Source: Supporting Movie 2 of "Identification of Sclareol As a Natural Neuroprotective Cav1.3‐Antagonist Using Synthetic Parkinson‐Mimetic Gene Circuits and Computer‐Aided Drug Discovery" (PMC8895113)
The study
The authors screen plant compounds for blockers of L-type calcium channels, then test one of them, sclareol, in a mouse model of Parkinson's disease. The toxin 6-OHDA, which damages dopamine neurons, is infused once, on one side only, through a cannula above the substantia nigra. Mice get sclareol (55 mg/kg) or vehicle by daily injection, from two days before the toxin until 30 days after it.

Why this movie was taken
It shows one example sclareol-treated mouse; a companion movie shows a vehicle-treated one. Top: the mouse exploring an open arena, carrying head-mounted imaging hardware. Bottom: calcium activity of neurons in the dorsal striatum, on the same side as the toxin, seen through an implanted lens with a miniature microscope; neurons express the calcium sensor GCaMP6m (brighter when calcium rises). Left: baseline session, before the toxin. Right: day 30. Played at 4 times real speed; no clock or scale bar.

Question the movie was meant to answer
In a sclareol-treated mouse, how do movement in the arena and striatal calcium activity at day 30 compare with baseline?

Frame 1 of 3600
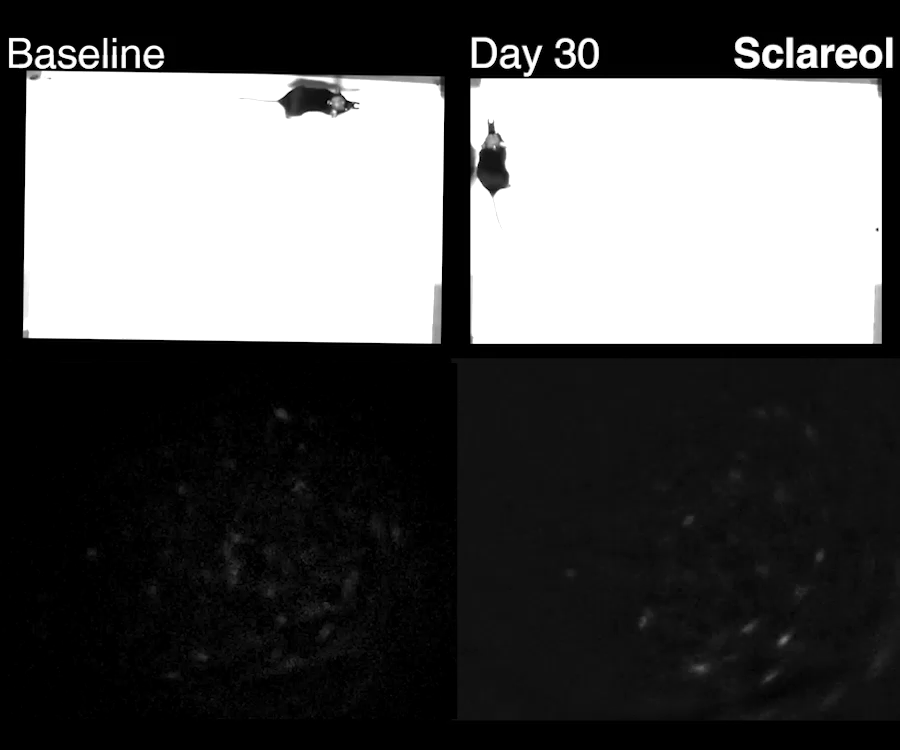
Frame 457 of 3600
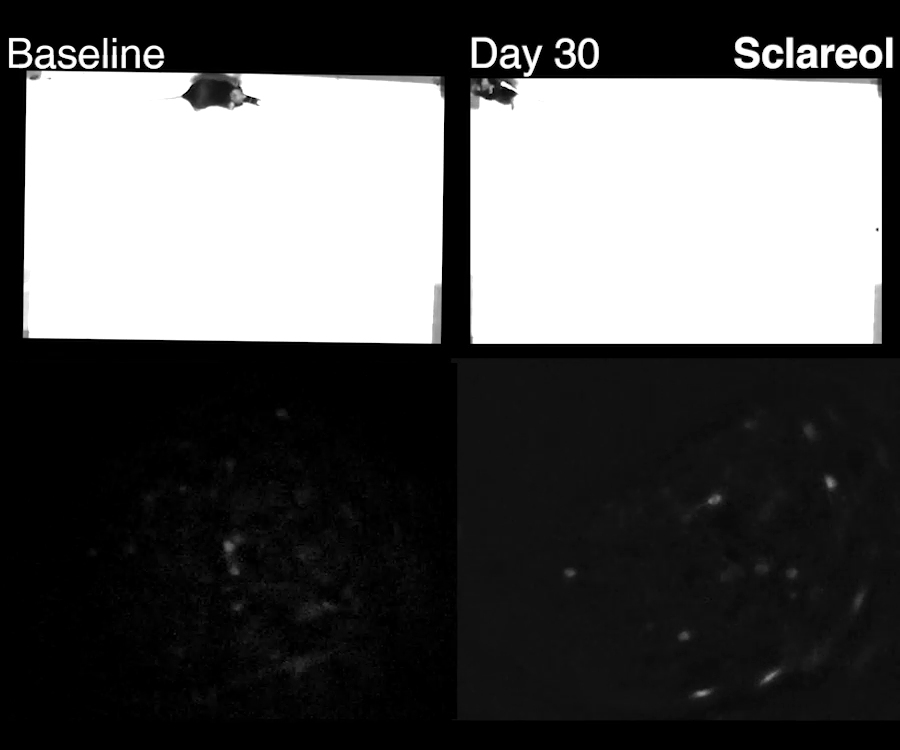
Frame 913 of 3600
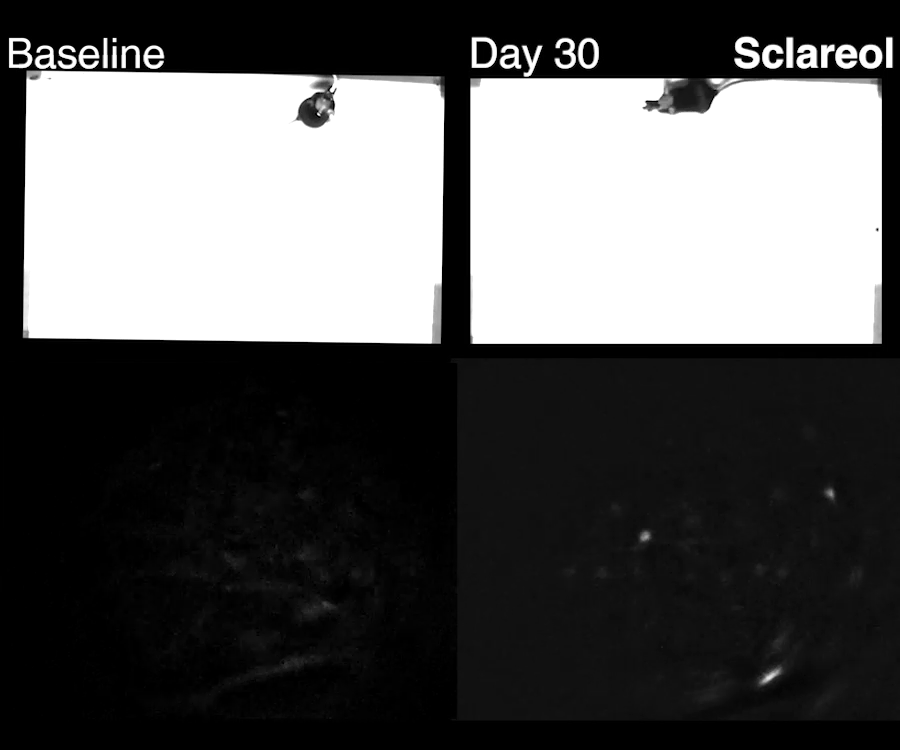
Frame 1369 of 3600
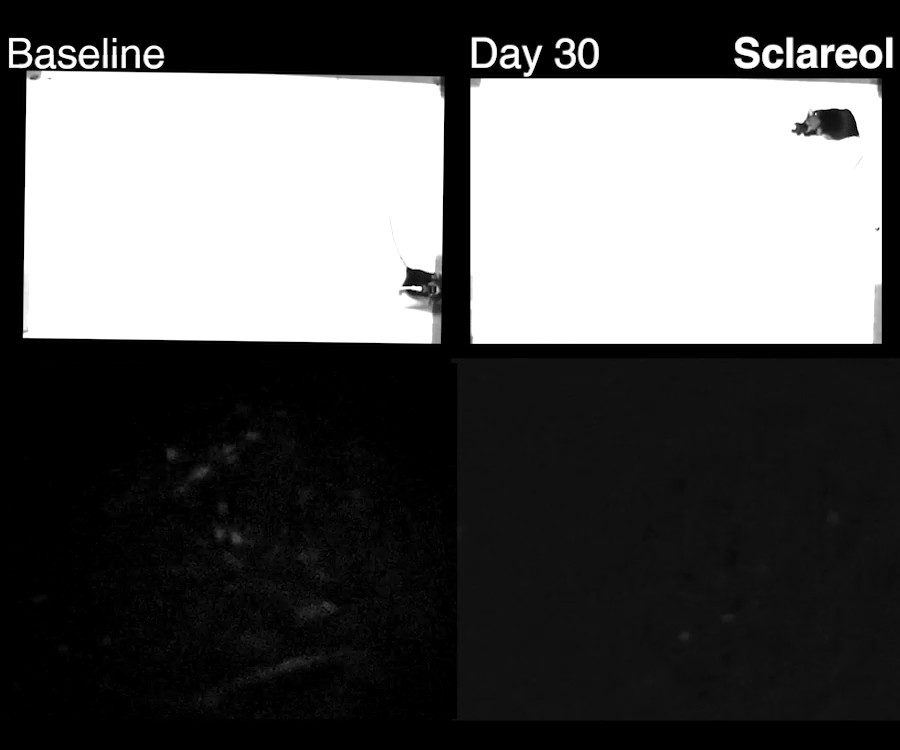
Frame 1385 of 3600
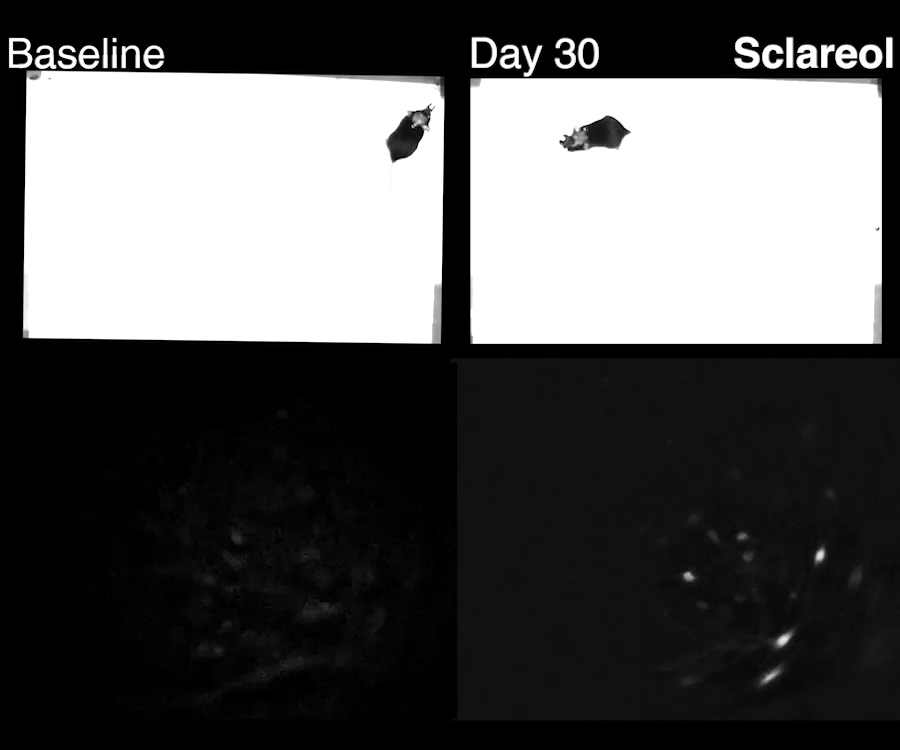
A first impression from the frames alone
One day 30 neuron seems to fire preferentially near one far corner. In the contact sheets what looks like the same isolated outer cell is bright at 1, 457, 719, 924, 3265 and 3285. In each the mouse is in, beside or heading into the same far corner or the adjoining upper side wall. The cell is dark or very faint in most frames taken at the opposite far corner (103-411, 1643-1848, 2361-2464, 3182). It does not fire on every visit (dark at 514, 1950, 2566, 3387), and 3265-3285 may be one event. The notes treat recruitment as action-linked and do not test position. Dorsal striatal neurons are known to carry action and some spatial or egocentric signals, so this could be a place, heading or approach-turn cell. The mouse spends much time in this corner, so chance overlap is a real risk.

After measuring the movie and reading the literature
Striatal neuron active on runs toward one corner
In one session of one mouse, one neuron in a movement-control area of the brain lit up on 6 of 10 runs toward one corner and on none of 7 runs away from it, and was mostly quiet when the mouse rested there, but much of the evidence comes from the early part of the recording.

The strongest evidence against the finding comes first. When the first large burst is left out, the cell's preference for the corner is no longer exceptional among 137 cells (family-wise p 0.66), and in the second half alone nothing about it survives that correction. The cell was picked by eye, so this matters.

What is seen is nevertheless consistent. The reader's cell is real, sits at one fixed place, and can be separated from a dim neighbour. It is clearly bright in 6 of 11 visits to the upper-left corner and 0 of 12 to the upper-right (p 0.005), and on 6 of 10 leftward against 0 of 7 rightward runs along the far wall (p 0.035). The leftward score is 4 of 5 in the first half and 2 of 5 in the second.

It is not a simple place signal. While the mouse rests, the two corners do not differ (p 0.33), and the signal fades within a visit. Over the whole session, direction and place both matter: with travel direction held fixed, the left end exceeds the right end (17 versus 21 passes; rank 1 of 137), and at the left end one direction exceeds the other (17 versus 9 passes; rank 1, two-sided family-wise p 0.079). At the right end direction makes no difference. Both effects remain after removing speed and the activity of the other cells. Other measurements weaken the case: four leftward runs are silent, three of these among the slower ones; the bottom wall shows no direction preference; the crossing-based score is only rank 6 and is expected by chance; and direction alone is only rank 3.

My first pass cropped the arena; with correct tracking, direction-tuned cells appear above chance in all four panels at a one-sample lag, and moving-corner-tuned cells in both day 30 panels but neither baseline. The vehicle mouse has them too, so nothing links this cell to sclareol.

The source text, Figures 4 and 5 and the supplement passages align no activity to position or direction. The nearest known result is the rat boundary-cell study PMC6591168. Mouse striatal neurons also prefer one turning direction and respond unreliably (PMC11057506), and are quiet at rest (PMC8163504).

I give 50% to joint direction-and-place tuning gated by movement in this one cell. Unreliable movement recruitment plus selection is the main rival. The frame of reference, brief head turns, cell type and cause are untested.

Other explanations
1) Pure place cell: 6 of 11 corner visits fire, but still-corner contrast is p 0.33, signal decays within visits (919-1051: 15.0 in the first 5 samples, -0.9 after), and the same corner gives little in the clockwise direction. 0.05. 2) Egocentric wall cell (wall on the right in the image): for, far and left walls; against, bottom wall 0.78 vs 0.80, right end no direction effect (p 0.26). 0.10. 3) Approach turn: correlation with turn rate -0.03 to 0.02 at all lags and no model gain; but sampling is too coarse (about 1 s) and 10% of headings were flipped, so brief turns are not excluded; turn preference is well known in striatum. 0.10. 4) Unreliable movement/speed recruitment plus selection by eye and an early run of bursts: for, speed or population alone each give cross-validated R2 0.18 (both 0.22), leftward non-firing runs tend to be slower, family-wise significance is lost without the first burst; against, 0 of 7 fast rightward runs and the residual tests. 0.23. 5) Neighbour bleed-through, drift, saturation: rejected. 0.02.

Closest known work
Nearest: PMC6591168 (opened in passages), rat dorsomedial striatum in an open field: 171/939 egocentric boundary cells, firing at the perimeter only for particular movement orientations, 31 head-direction and 19 spatially stable cells. Same: wall-bound, direction-dependent firing in an open arena. Differs: rat spikes, many laps, frame of reference tested; our cell does not keep its preference on all walls. PMC11057506 (opened in passages), miniscope imaging of mouse striatum during free movement: strong preference for contralateral over ipsilateral turns, and low reliability of single neurons from event to event. Same: lateralised, unreliable movement responses; differs: turns, not place. PMC8163504 (opened in passages): mouse striatal projection neurons nearly silent at rest, rising with locomotion, also after 6-OHDA; treadmill only. Left as new: only the one-cell combination of direction and arena end at day 30 after toxin plus sclareol.

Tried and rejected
Pure place (still contrast p 0.33); turn rate (correlation about 0); whole-population direction bias (crossings p 0.67); bleed-through, drift, saturation; speed and population recruitment as the whole explanation (residual tests pass in the whole session). Withdrawn from my first report: that the direction contrast of this cell is the largest of all ROIs (it is rank 3 at lag 1 and two-sided family-wise p 0.11; the lag was chosen afterwards), that the direction effect survives removal of the first burst without qualification (p <0.004 uncorrected, family-wise 0.098 one-sided, 0.89 two-sided), that corner tuning beats chance in no panel, and that this mouse's baseline lacks direction tuning (both came from cropped tracking). Not run: identity of the cell across days, full-rate analysis of head turns (frames every 6th only).

